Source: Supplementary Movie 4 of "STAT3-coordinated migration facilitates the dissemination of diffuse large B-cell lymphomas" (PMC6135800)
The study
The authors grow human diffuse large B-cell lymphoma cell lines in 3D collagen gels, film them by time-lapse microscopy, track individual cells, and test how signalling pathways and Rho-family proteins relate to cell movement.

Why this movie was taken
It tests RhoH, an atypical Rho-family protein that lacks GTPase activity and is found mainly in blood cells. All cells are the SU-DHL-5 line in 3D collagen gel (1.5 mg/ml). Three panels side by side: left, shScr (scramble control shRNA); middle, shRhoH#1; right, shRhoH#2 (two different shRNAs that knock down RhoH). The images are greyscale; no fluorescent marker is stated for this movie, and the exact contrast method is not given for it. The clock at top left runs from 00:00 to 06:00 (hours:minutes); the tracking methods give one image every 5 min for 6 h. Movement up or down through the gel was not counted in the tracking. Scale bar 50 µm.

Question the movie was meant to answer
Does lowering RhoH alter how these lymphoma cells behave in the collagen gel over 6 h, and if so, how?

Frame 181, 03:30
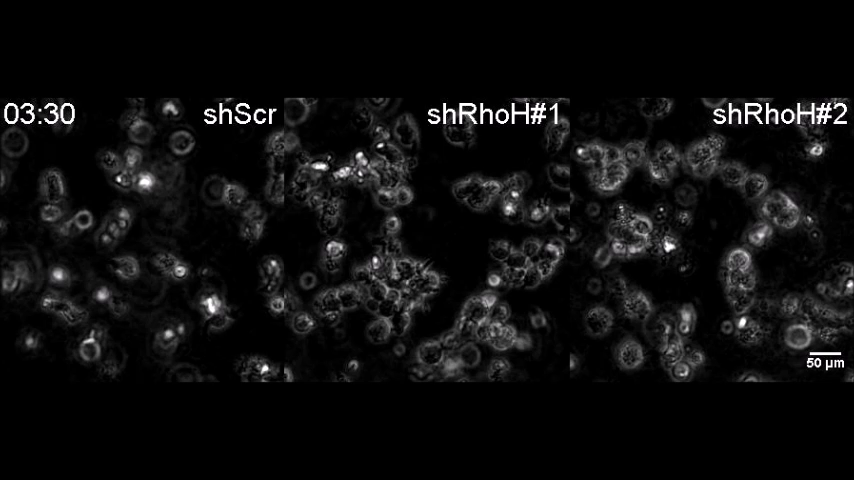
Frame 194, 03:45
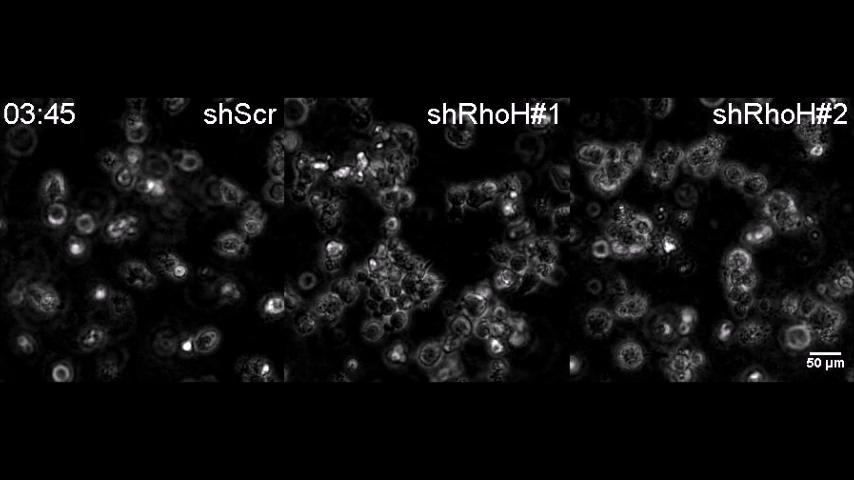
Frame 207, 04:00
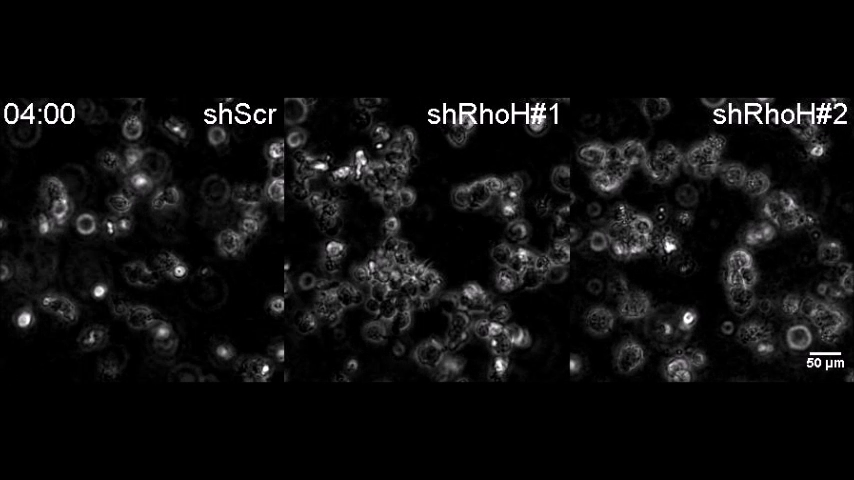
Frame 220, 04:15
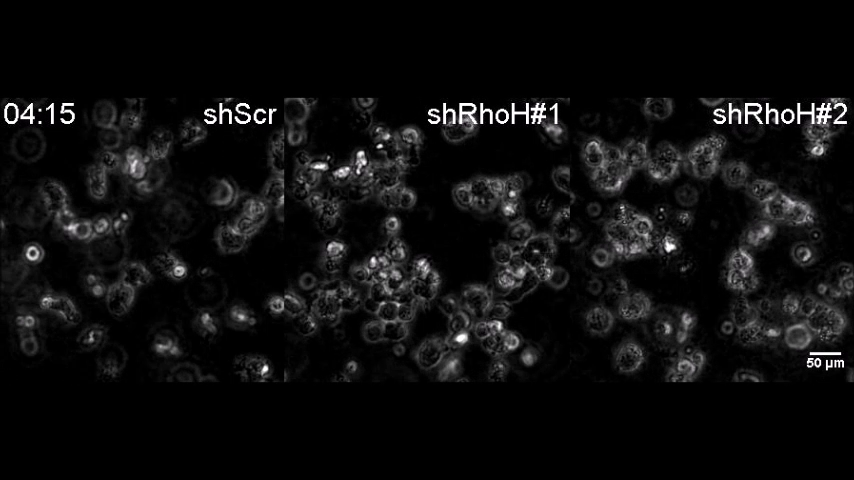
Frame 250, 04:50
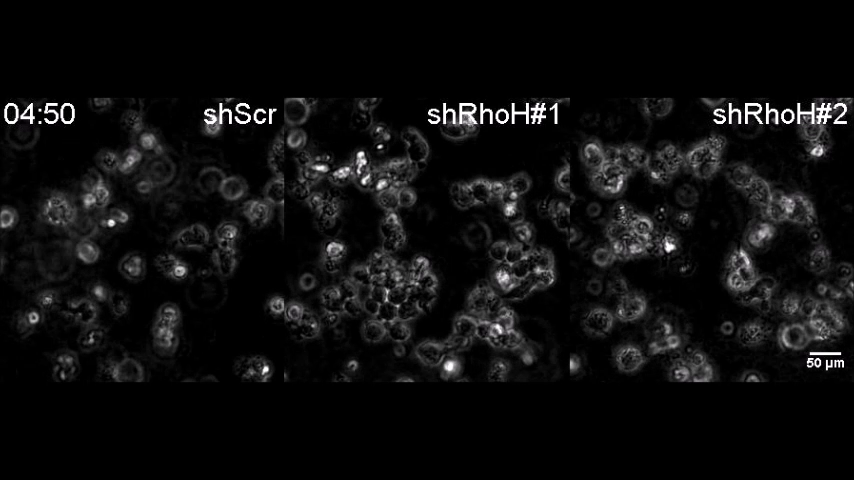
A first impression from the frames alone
A control cell stays docked for about 100 minutes beside one immobile granular body, then leaves. In most sampled images from 03:15 to 04:55, a bright compact cell sits in almost the same place beside a faint immobile body, shifting by much less than a cell width. It briefly looks displaced or split at 03:25 and 04:15, and the spot is empty or changed by 05:05. A bright cell is also near this body in many images before 03:15. The notes describe control contacts as brief, so a dwell this long stands out. The cell may be tethered to a dying cell or matrix, feeding on or sampling it, or different cells may reuse one gap in the collagen.

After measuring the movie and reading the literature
"Docked" control cell never moves and never leaves
The bright object said to park beside a granular body for 100 minutes and then leave is there, unmoving, throughout the six-hour film, and it only seemed to leave because other cells passed across it.

What cannot be said first: no viability dye or membrane label exists, so what the bright object is, and whether it is alive, is untested. The claim below covers one object pair in one movie.

The reported event is a control lymphoma cell that parks beside an immobile granular body from about 03:15 to 04:55 and is gone by 05:05. Two neighbouring bodies fit the description, a bright-cored object and a faint granular one, low in the left half of the shScr panel.

The pair is real; the story is not. With drift removed and single captures as templates, the bright object is found in 73 of 73, 73 of 73 and 71 of 73 captures, from 00:00 to 06:00. Random textured sites given the identical test reach medians of 20.5, 14.5 and 10 of 73 and never exceed 65. My first comparison had searched more generously at the object than at random sites, so I replaced it. The object's weakest captures are 01:50, 02:55, 03:15 and 03:25. During the claimed dwell it moves about 1 µm relative to another static body; its early 7-pixel shift is shared by other static bodies, so it is stage or gel drift.

Why did it seem to come and go? A ring-shaped cell arrives at 03:10, abuts or overlaps the object until 03:30 and goes, giving the "displaced or split" look at 03:25. Another lies over it at about 05:00-05:10 and then slides right, giving the "changed" site at 05:05. The object is then visible again and stays to the end. At 04:15 it looks normal, so that part of the description is not explained.

What is it? Seen: it does not move, and its bright core shrinks from 48 to 16 pixels while a control body stays near 60. Inferred: a dead or dying cell. A live stuck cell, or dimming by focus change, is not excluded. No excess of visitors was found (12% occupancy at the object, 8% at the granular body, random median 18%), though that measure is blind to long stays.

Static areas occur in 9 of 9 panels measured in three other movies, but that count mixes slow, clustered and dead cells. Fig 5b and Supplementary Fig 5f plot speed and step length, not docking; the passages read do not mention such bodies. The nearest paper opened, PMC5895587, reports variable motility in B lymphocytes.

Verdict: immobile pair confirmed; 100-minute dwell and departure refuted; nothing new remains.

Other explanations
1) A live cell docks for 100 min, then departs: against it S is present before, during and after; <2%.
2) Different cells reuse a gap: against it the same internal pattern is found in 71-73 of 73 captures. Residual occupancy (S 12%, G 8%; random 10/50/90th percentiles 8/18/47%) shows no excess of visitors, but that measure uses a 25-capture running median, so it is blind to long stays and depends on threshold; <3%.
3) Feeding on or sampling a dying cell: no transfer seen and about 56 µm separation; not testable without labels; about 2%.
4) Live sessile cell stuck in matrix: not excluded; about 25%.
5) Reader meant R2 (x 33, y 318): it appears about 04:15-04:20 and stays to 06:00, so it neither spans 03:15-04:55 nor leaves; about 5%.
Items 4 concerns what S is, the others concern the event.

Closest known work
Nearest opened: PMC5895587 (abstract in a check, keyword passages), B lymphocytes differ widely in speed and diffusivity depending on matrix. Same: motility heterogeneity in B-lineage cells. Differs: other cells and matrices; no docking beside an immobile body in the passages returned. PMC9763939 (keyword passages): amoeboid motility of B-leukaemic and lymphoma lines; only dead-cell exclusion in flow cytometry turned up. PMC6135800 (opened): same movie, population speed only. PMC6650390 (search abstract only): NK cells in collagen. Neither B-cell paper was read in full. Nothing is left as new, since the event is absent.

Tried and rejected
First coordinates were offset by the frame-sheet title; re-located on the temporal median. Whole-panel phase correlation gave no usable drift. The a check comparison was unequal between S and random sites; replaced by the equal, drift-corrected test of a check. First static-object count returned nothing; replaced by a check. Tracking R2 before 04:15 gave noise. G is matched in only 65-69 of 73 captures at 0.7, lost when cells cross it (01:00-01:05, 04:25, 04:35, 05:35-05:40), so its persistence is a little less complete. A neighbouring site (about x 48, y 306) shows a fixed bright spot with an elongating textured cell repeatedly over or beside it (74% residual occupancy); a different lead, cell identity not established, not claimed.

